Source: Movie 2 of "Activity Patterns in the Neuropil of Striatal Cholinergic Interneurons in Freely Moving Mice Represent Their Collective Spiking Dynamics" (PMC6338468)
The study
The authors image calcium in cholinergic interneurons of the dorsal striatum in freely moving mice, through an implanted 1 mm GRIN lens and a head-mounted microendoscope. They ask what the signals from cell bodies and from the surrounding neuropil (the mesh of dendrites and axons) reflect.

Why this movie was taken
It enlarges a small patch of the microendoscope field, said to hold one cholinergic cell body surrounded by cholinergic neuropil, during one activation event. ChAT-Cre mice express GCaMP6s (brighter when calcium rises) only in cholinergic interneurons. The movie is a 3-D surface plot, not a raw image: the floor axes are position in µm (caption: 40 × 60 µm patch) and height is fluorescence change, %ΔF/F, from 0 to 100. Colour seems to be rescaled between frames, so read values from height. The cell body is not labelled. Imaging was at 10 frames/s; the printed clock runs from 0 to 1.7 s.

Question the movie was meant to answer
During an activation event, how does the calcium signal change across the patch, and how do the cell body and its surroundings compare in size and timing?

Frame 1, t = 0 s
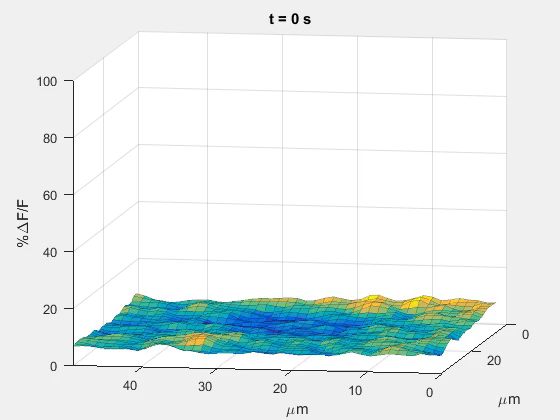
Cholinergic interneurons make up only 1-2% of striatal neurons, but each has a large cell body, branching dendrites and a very dense axon that releases acetylcholine across the surrounding tissue. Other recordings show that they fire spontaneously at a few spikes per second, and neighbouring cells often pause or burst together. Spikes open voltage-gated calcium channels in the soma and its processes, and the calcium binds GCaMP6s. Because only cholinergic cells express the sensor, signal around the soma should come from cholinergic dendrites and axons, from this cell and many others, although one-photon endoscopy also mixes in out-of-focus light. The experiment asks whether soma and neuropil rise together, and by how much.

At this moment the patch is quiet: ΔF/F lies almost flat, at roughly 5-10% throughout, with ripples of only a few percent and no peak that marks a cell body. This doesn't mean the cells are silent. Tonic firing probably sustains a steady calcium level that is absorbed into the baseline, and GCaMP6s is too slow to resolve its individual spikes. A shallow central dip may overlie the soma, whose brighter resting fluorescence would reduce fractional fluctuations, but at this height it could equally be noise.

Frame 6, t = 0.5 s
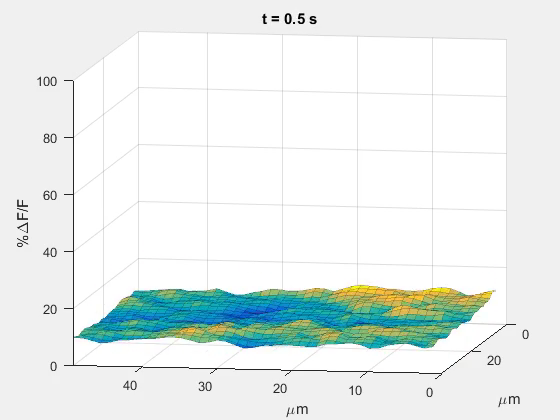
The cholinergic network stays near its resting state for most of this half second, then may begin to activate in the last tenth. Up to 0.4 s, ΔF/F only flickers by a percent or two. At 0.5 s most of the patch sits about 3% higher, with no local peak. A lift this broad would fit many cholinergic axons and dendrites starting to load calcium together, perhaps as neighbouring cells raise their firing above the tonic rate. GCaMP6s takes some 100 ms or more to brighten, so spiking would have begun slightly earlier. A single frame this small could still be a shared brightness fluctuation or slight tissue movement, so the next frames must confirm it.

The shallow central dip persists from frame to frame and shifts upward with its surroundings. That makes pure noise less likely than I suggested and favours a fixed structure, possibly the soma, though its identity remains unproven. Nothing yet shows soma or neuropil leading.

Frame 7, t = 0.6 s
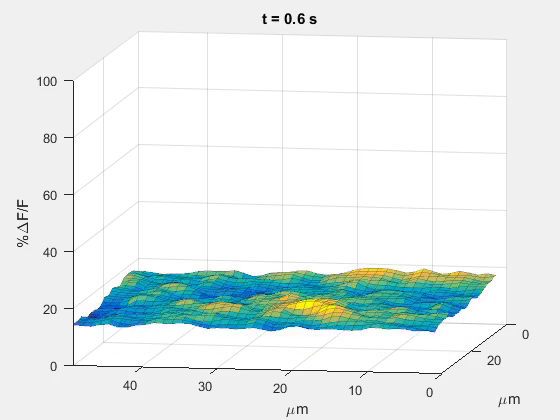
The cholinergic activation is now under way: calcium signal climbs across the whole patch, from about 10% to about 15% ΔF/F in 0.1 s. A second, larger rise in the same direction supports the tentative onset at 0.5 s and makes a one-frame flicker unlikely. The edges gain about 5-6% and the interior about 7-8%, as expected if dendrites and axons of many cholinergic neurons are loading calcium nearly together, probably because those cells have raised their firing in synchrony, with some extra calcium entry near the center. Light from out-of-focus neuropil could also even out the rise.

On top of this, one spot roughly 10 µm wide in the interior now stands a few percent above its surroundings. It could be part of the soma, or a thick proximal dendrite, starting to add its own calcium to the shared signal, but it is little larger than the ripples and needs to persist. It lies beside the shallow dip, yet the dip itself gains about as much as the spot and has nearly filled, which favors my suggestion that the dip marks the soma. So far, the broad rise was detectable before any clear local peak.

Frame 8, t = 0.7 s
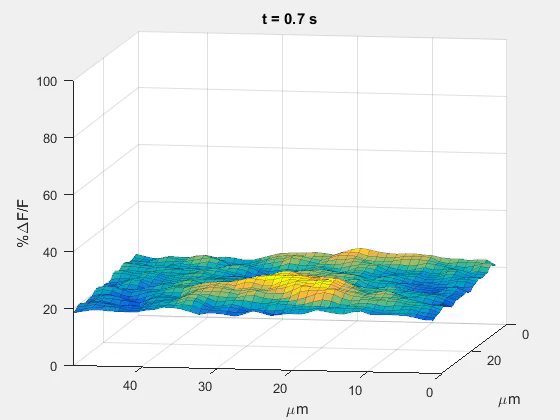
The activation strengthens, and a local source now emerges from the shared cholinergic signal. The surroundings climb again, from about 15% to nearly 20% ΔF/F, so axons and dendrites across the patch are still gaining calcium at roughly the previous rate, as expected if many cholinergic neurons keep firing above their tonic level. The interior spot persists, gains perhaps 7-9% in the same 0.1 s, and broadens into a mound roughly 20 µm across, standing some 6-8% above its neighbours.

Its persistence and growth make noise unlikely, and its width suits the large soma of a cholinergic interneuron, perhaps with a thick proximal dendrite along the lower shoulder on one side. The soma probably adds calcium from its own spikes to the neuropil signal overlying it. A smaller rise near one edge also persists, so the neuropil is not perfectly uniform. The broad rise still appeared first, but at 10 frames/s a lead of about one frame doesn't show that neuropil drives the soma.

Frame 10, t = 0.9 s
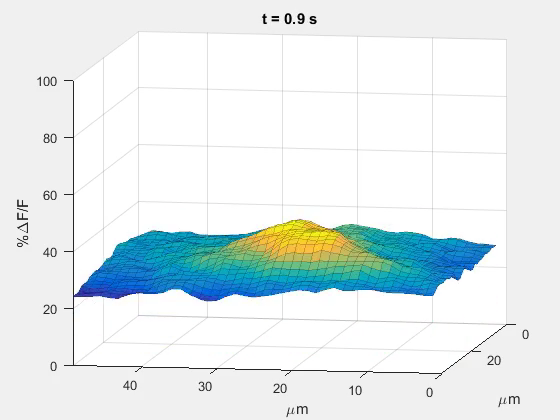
The soma and the surrounding cholinergic neuropil keep gaining calcium together, but the soma now gains about twice as fast. The mound climbs from about 26% to just over 40% ΔF/F in 0.2 s, while the surroundings go from about 20% to 24-29%, so the soma's lead roughly doubles to about 15%. Both rise at every step and neither levels off. GCaMP6s accumulates signal over successive spikes, so this probably reflects a sustained burst rather than a single spike, with the sensor's slow binding stretching the climb.

The growing lead strengthens the case that the mound is a soma with its own calcium entry and not just a bright patch of neuropil. Its flanks slope gently into the surroundings, which could reflect proximal dendrites or out-of-focus somatic light. The one-sided shoulder has merged into those flanks, so my suggestion of a thick dendrite there is weaker. The neuropil has still gained about half as much as the soma since rest, even at the patch edges, as expected if other cholinergic cells are active too.

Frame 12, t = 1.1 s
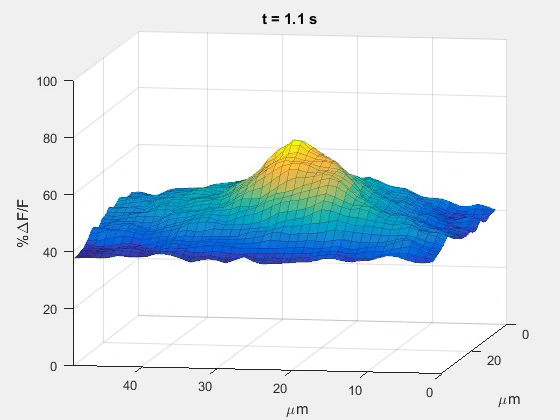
The activation accelerates in both soma and neuropil. The soma climbs from just over 40% to about 70% ΔF/F, adding roughly 13% and then 15% per 0.1 s, while the neuropil away from it goes from 24-29% to about 38-43%, gaining about 5% and then 9% at one corner. Spiking may be intensifying, but GCaMP6s binds calcium cooperatively, so steady calcium build-up could also produce a steepening signal.

The soma's lead has doubled again to about 30%, and its broad, flat-topped mound is now a steeper single peak, as expected if calcium in the cell body increasingly outweighs the neuropil signal over it.

Even so, soma and neuropil keep roughly the 2:1 ratio of gains since rest, without a visible lag during this climb. That fits shared recruitment of many cholinergic neurons, although scattered somatic light probably adds to the nearby neuropil signal. Neither has peaked.

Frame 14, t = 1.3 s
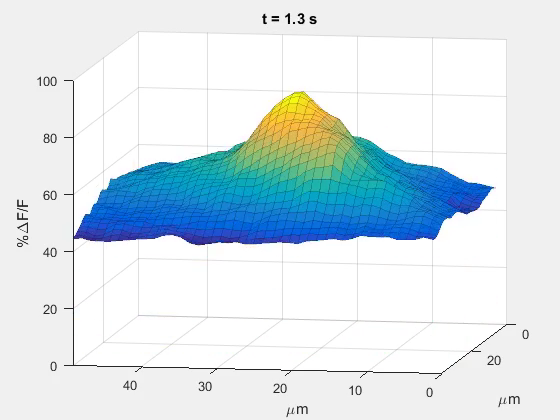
The soma is probably nearing the top of its calcium transient, while the surrounding cholinergic neuropil is still climbing. The soma goes from about 70% to nearly 90% ΔF/F, but its gain falls from roughly 12% to 5% per 0.1 s. The neuropil reaches about 44-54%, gaining about 3-6% and then 3-5% per step, less than the 6-7% it gained just before. The acceleration at 1.1 s has therefore ended in both, slightly sooner in the neuropil and more sharply in the soma. Calcium entry there is probably falling toward balance with buffering and extrusion as firing eases. GCaMP6s responds slowly, so spiking may already have dropped; sensor saturation is less likely at this ΔF/F.

Soma and neuropil still keep about a 2:1 ratio of gains, with the soma's lead now near 40%. The neuropil's gentler slowing could mean that other cholinergic cells remain active, or that scattered somatic light and mixed dendritic and axonal signals smooth it. One slowed step is too little to show that the soma peaks first.

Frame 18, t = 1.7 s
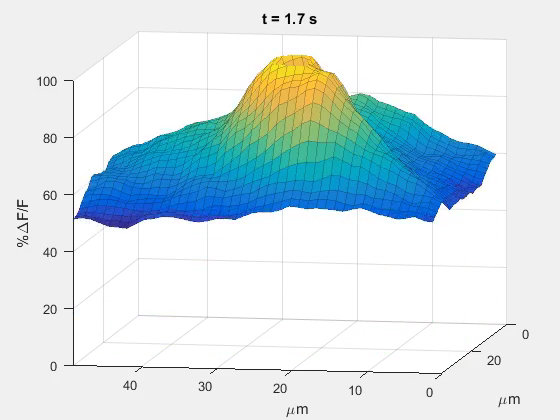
The soma and surrounding cholinergic neuropil are still accumulating calcium when the movie ends, but more slowly than during the steep climb. The soma goes from nearly 90% to about 100% ΔF/F in 0.4 s, gaining 2-3% per step, then about 6% at 1.6 s. That renewed gain weakens my suggestion that it was about to peak. Its summit is broad and flat at 1.7 s, but the plot stops at 100%, so this could be a cut-off peak, not a plateau.

Most of the neuropil reaches about 50-60%, gaining 6-12%, and the smaller rise near one edge gains at least as much as the soma. Other cholinergic processes, or another cell nearby, probably remain active there. Slowing with continued gain fits calcium entry still slightly exceeding clearance, with GCaMP6s lagging behind any fall in firing.

Overall, soma and neuropil rise together, with the soma gaining roughly twice as much since rest. Neither visibly decays, so the clip cannot show which peaks first, or how much neuropil signal is scattered somatic light.

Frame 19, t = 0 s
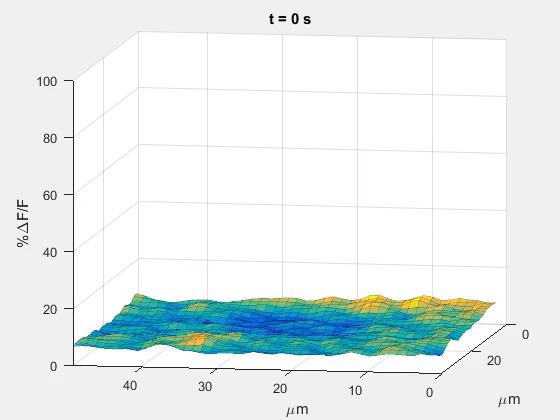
The cholinergic network hasn't recovered here: the clock has returned to 0 s, so the movie has restarted and this is the same quiet state seen before the activation. The drop to roughly 5-10% ΔF/F says nothing about calcium clearance. GCaMP6s decay usually takes hundreds of milliseconds or longer, and no falling phase was recorded.

Side by side, the resting and final states show the size of the response. The soma has gained at least 95% ΔF/F, since its final summit may be cut off, and the surrounding neuropil about 43-57%, close to 2:1. Even the patch edges rise far above their resting ripples of a few percent, so the neuropil signal is substantial. Shared activity in many cholinergic dendrites and axons probably contributes, but scattered somatic light remains mixed in.

The shallow resting dip, roughly 15-20 µm across and 2-3% below its surroundings, lies under the center of the later mound once perspective is allowed for. This supports my first suggestion that the dip overlies the soma, perhaps because bright resting fluorescence there reduces fractional fluctuations.

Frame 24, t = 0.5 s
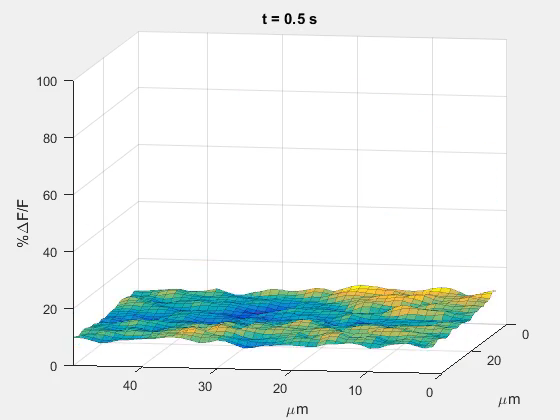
The cholinergic network again sits at rest until 0.4 s and begins to load calcium by 0.5 s. This is the same event replayed, so it isn't independent evidence of a repeatable response. The roughly 3% lift across most of the patch at 0.5 s is no larger than many local ripples, but the climb known to follow makes it the likely onset.

Cholinergic interneurons often pause around salient events in other recordings. Here the neuropil shows no sustained fall before the rise, although GCaMP6s decays too slowly to exclude a brief pause.

The soma still has no peak of its own. The shallow dip near its likely position rises with its surroundings and looks narrower on one side, so the soma may already be gaining calcium there, hidden by its lower starting ΔF/F. My remark that the broad rise appeared first therefore describes when a peak became visible, not which compartment activated first.

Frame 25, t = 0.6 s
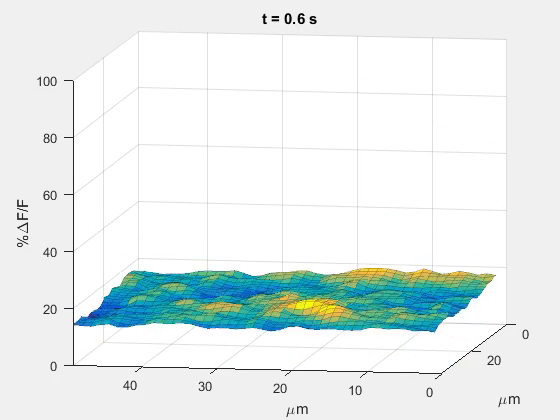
The soma and surrounding cholinergic neuropil load calcium within the same 0.1 s, and the soma may already be gaining faster. In this replayed onset, the neuropil rises from about 9-12% to 14-18% ΔF/F even at the patch edges, while the interior spot gains about 8% and ends a few percent above its neighbours. The larger mound known to follow makes that small excess probably the first visible part of the somatic signal. The spot is narrower than the later mound, perhaps because only its brightest part yet clears the neuropil ripples.

The spot emerges from a ridge beside the dip that was already near its neighbours' height at 0.5 s. The dip gains about as much, 7-8% against 5-6% at most edges, so that its floor now lies level with the edges instead of 2-3% below them. This strengthens my suggestion that a lower starting level hid the soma: measured from rest, the dip has gained about 11-12% and the edges 8-9%.

The raised far edge keeps pace without growing taller, so it is not yet a distinct source. Broad recruitment of many cholinergic processes still fits best, with neither compartment resolvably leading.

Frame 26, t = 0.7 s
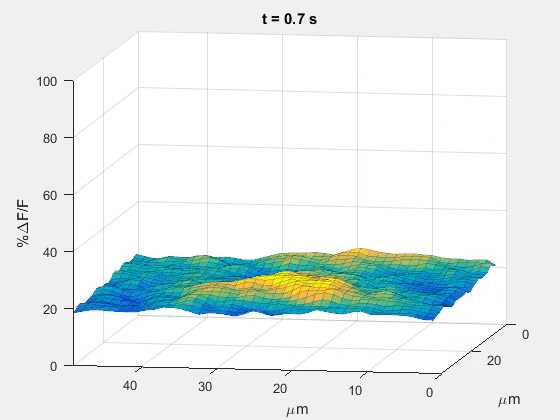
The soma now clearly outpaces the neuropil, though not yet by the 2:1 seen later. The mound gains about 7-8% ΔF/F in 0.1 s, while most of the patch edge gains about 5%, so the gain since rest is roughly 1.5 times that of the neuropil. An excess visible this early fits soma and processes responding to the same rise in firing better than one slowly filling from the other, though 0.1 s sampling can't exclude a short lag. The modest ratio could mean that much of the early somatic signal is neuropil lying over and under the cell.

The mound grows mainly by absorbing small bumps that were separate at 0.6 s, including those under its one-sided shoulder. They were probably parts of one soma, perhaps with a proximal dendrite, just clearing the ripples. The dip, partly hidden behind the mound's crest, also gains about 7% and now stands slightly above the edges, so it still behaves like part of the same active cell.

One part of the far edge gains about 7%, more than its neighbours, and sharpens into a small peak. I called it indistinct at 0.6 s; it may now be a separate local source, such as a dendrite or a neighbouring cholinergic cell.

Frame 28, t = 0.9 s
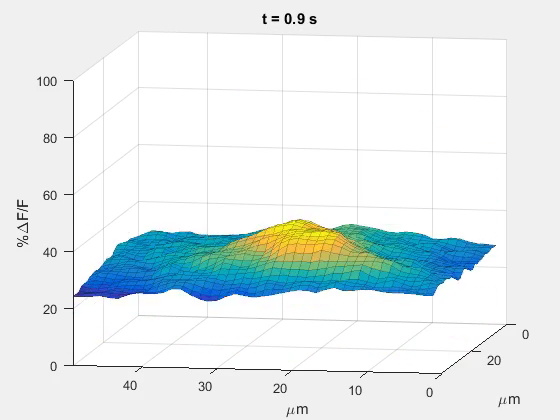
The soma keeps filling with calcium at an almost constant pace, about 7-8% ΔF/F in each 0.1 s step, as its peak climbs to just over 40%. Sustained firing above the tonic rate would explain this, with GCaMP6s summing successive spikes; the steepening seen by 1.1 s has not begun. At 0.8 s the mound still has a main peak and a side bump. By 0.9 s they have fused into one elongated dome, which supports their being parts of one cell, now well clear of the ripples. Within it the highest point shifts about 10 µm, from where the first spot appeared to the site of the resting dip. The dip site started 2-3% lower and has gained more, so it is probably the center of the soma, and the first spot its flank or a proximal dendrite.

The neuropil also rises everywhere, but unequally. The corner farthest from the soma gains only about 5-6% over the interval, and other edges roughly 6-9%, so the soma's lead here is 2-3 fold. Weaker gain at a distance could reflect scattered somatic light or the cell's own proximal dendrites, added to shared network activity.

The small far-edge peak gains about 8%, little more than its neighbours, so my case for a separate source there weakens.

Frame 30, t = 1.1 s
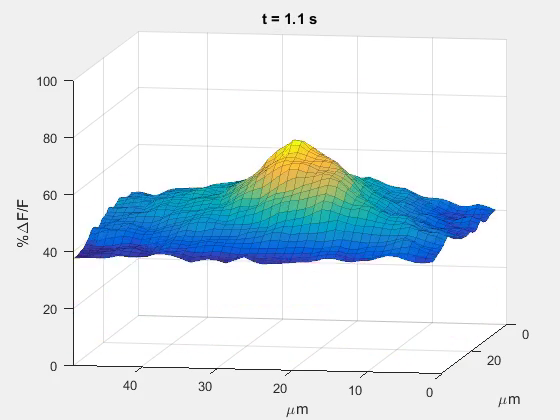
The soma shifts from a steady climb to accelerating calcium gain, and the neuropil accelerates with it. The soma's step rises from about 7-8% to 13% and then 15% ΔF/F, taking it to about 70%. More frequent spikes would do this, as would GCaMP6s binding calcium cooperatively. Its peak grows in place over this interval and its flanks steepen, as expected if a fixed cell body loads calcium, rather than a wave crossing the patch.

The neuropil gains about 11-14% at the visible corners, about half the soma's rise. The corner farthest from the soma, which lagged until 0.9 s, gains about 5% and then 8%, while the far corner on the opposite side gains about 7% and then 6%. This weakens my suggestion that gain falls with distance: scattered somatic light alone would follow the soma's steps everywhere. Local cholinergic dendrites and axons probably contribute their own calcium, though step differences this small are close to the ripples.

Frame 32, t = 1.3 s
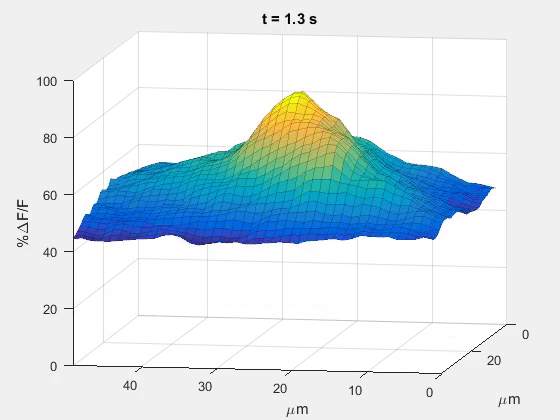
The soma's calcium gain slows sharply while the surrounding cholinergic neuropil slows more gently. In this replay, the soma's peak rises about 12% and then only 5% ΔF/F, to nearly 90%, whereas the patch edges gain about 4% and then 3-4%. The neuropil began to slow first: its step fell from 6-7% at 1.1 s to about 4% at 1.2 s, while the soma was still gaining 12%. Over the interval the soma still gains about twice as much, but in the last step the two are nearly equal.

Scattered somatic light alone should have slowed everywhere in step with the soma, so this mismatch strengthens the case for calcium entry in local dendrites and axons, probably including those of other cells.

The slowing is greatest at the mound's tip. Its flanks and one-sided shoulder slow less, gaining about 6% in the last step and broadening the summit. Somatic calcium entry is probably falling closer to clearance, but the later rise to about 100% means that this isn't the peak.

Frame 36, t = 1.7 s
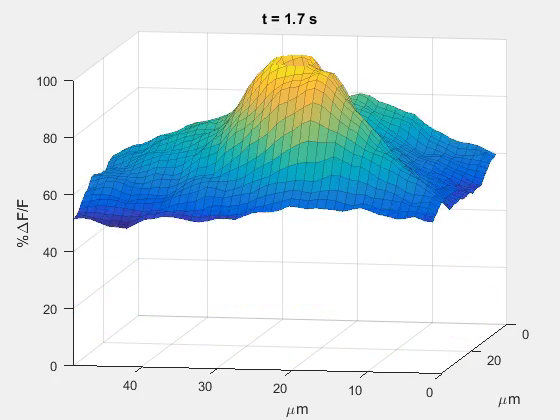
The soma starts gaining calcium faster again while the neuropil goes on slowing, the reverse of the pattern at 1.3 s. Until 1.5 s the soma adds only about 3% ΔF/F per step, and parts of the edge gain as much or more. The soma then gains about 6% by 1.6 s, and its flanks rise roughly 5-8% by 1.7 s, while most edges add only 1-3% per step. This cell probably fired another group of spikes as activity elsewhere eased, although one spot at the far edge also jumps late.

The flat summit is almost certainly cut off by the 100% limit: its level rim matches that height, and the color scale's top value is missing there. I therefore understated the final somatic signal, which exceeds 100%, probably by only a few percent.

The near edge gains less than a quarter as much as the soma in its late 6% step. If scattered somatic light reaches that edge in fixed proportion, it could explain at most about half of the edge's total rise. That favors calcium entry in local cholinergic processes, but neither compartment's decay is shown.

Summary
Striatal cholinergic interneurons are sparse, but their dendrites and dense axons fill the tissue between cell bodies. Spikes admit calcium through voltage-gated channels, and GCaMP6s reports it with a lag. The patch stays at about 5-10% ΔF/F until 0.4 s, with a shallow dip 15-20 µm wide where the mound later centers. At about 0.5 s the whole patch begins to rise, and by 0.6-0.7 s a mound, probably the soma, stands above its surroundings. By 0.9 s it reaches just over 40%, with neuropil at about 25-31%, and its highest point has moved about 10 µm onto the dip site. Both accelerate to 1.1 s (about 70% and 38-44%). The neuropil's gain then slows gradually from 1.2 s; the soma slows sharply at 1.3 s, then gains faster again at 1.6 s. At 1.7 s the soma reaches the plot's 100% limit, where its flat summit is probably cut off by a few percent, and the neuropil is at about 51-65%. Sustained firing shared by many cholinergic cells probably drives this. The clip then replays the same event, so it shows one activation and no decay.

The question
The movie answers this partly. Calcium signal rises across the whole patch, with no wave crossing it. The presumed soma and neuropil start within about 0.1 s of each other (0.5-0.6 s), and neither resolvably leads. The soma's gain since rest is about 1.5 times that of the neuropil edges at 0.6-0.7 s and about 2 times from 1.0 s on, or slightly more at the end given the cut-off. Their rises are broadly parallel but not identical, as their step sizes diverge from 1.2 to 1.7 s. The clip cannot show which peaks or decays first, whether the pattern repeats here, or how much neuropil signal is scattered somatic light. The study's wide-field movie shows repeated field-wide rises that fall again, but doesn't resolve this patch. Because ΔF/F depends on resting brightness, 2:1 is not a ratio of calcium concentrations.

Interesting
1. Soma and neuropil gains separate late: the neuropil slows first and gradually, the soma slows sharply at 1.3 s, then gains about 6% at 1.6 s while most edges add 1-3%. Local processes, including those of other cells, may carry their own calcium; scattered somatic light could explain at most about half of the near-edge rise. Confidence is moderate, from one event. Two-photon imaging, or soma-targeted and axon-targeted sensors, would test it.

2. A low rise at the far edge, visible at 0.7 s, persists to 1.7 s. It could be a dendrite, a neighbouring soma or uneven labelling. Confidence is high that it persists, low about its identity. Imaging a larger field at higher resolution, then staining for ChAT, could identify it.

3. The resting dip becomes the center of the mound. It gains more than the edges by 0.6 s, but starts 2-3% lower, so the first visible peak appears beside it. The soma's excess gain therefore begins almost at onset, which suggests that soma and processes follow the same firing rather than one slowly filling from the other. Confidence is moderate, as 0.1 s sampling hides short lags and the dip's identity is inferred from its place. Faster imaging with simultaneous spike recording, and the raw resting fluorescence of the patch, would test it.

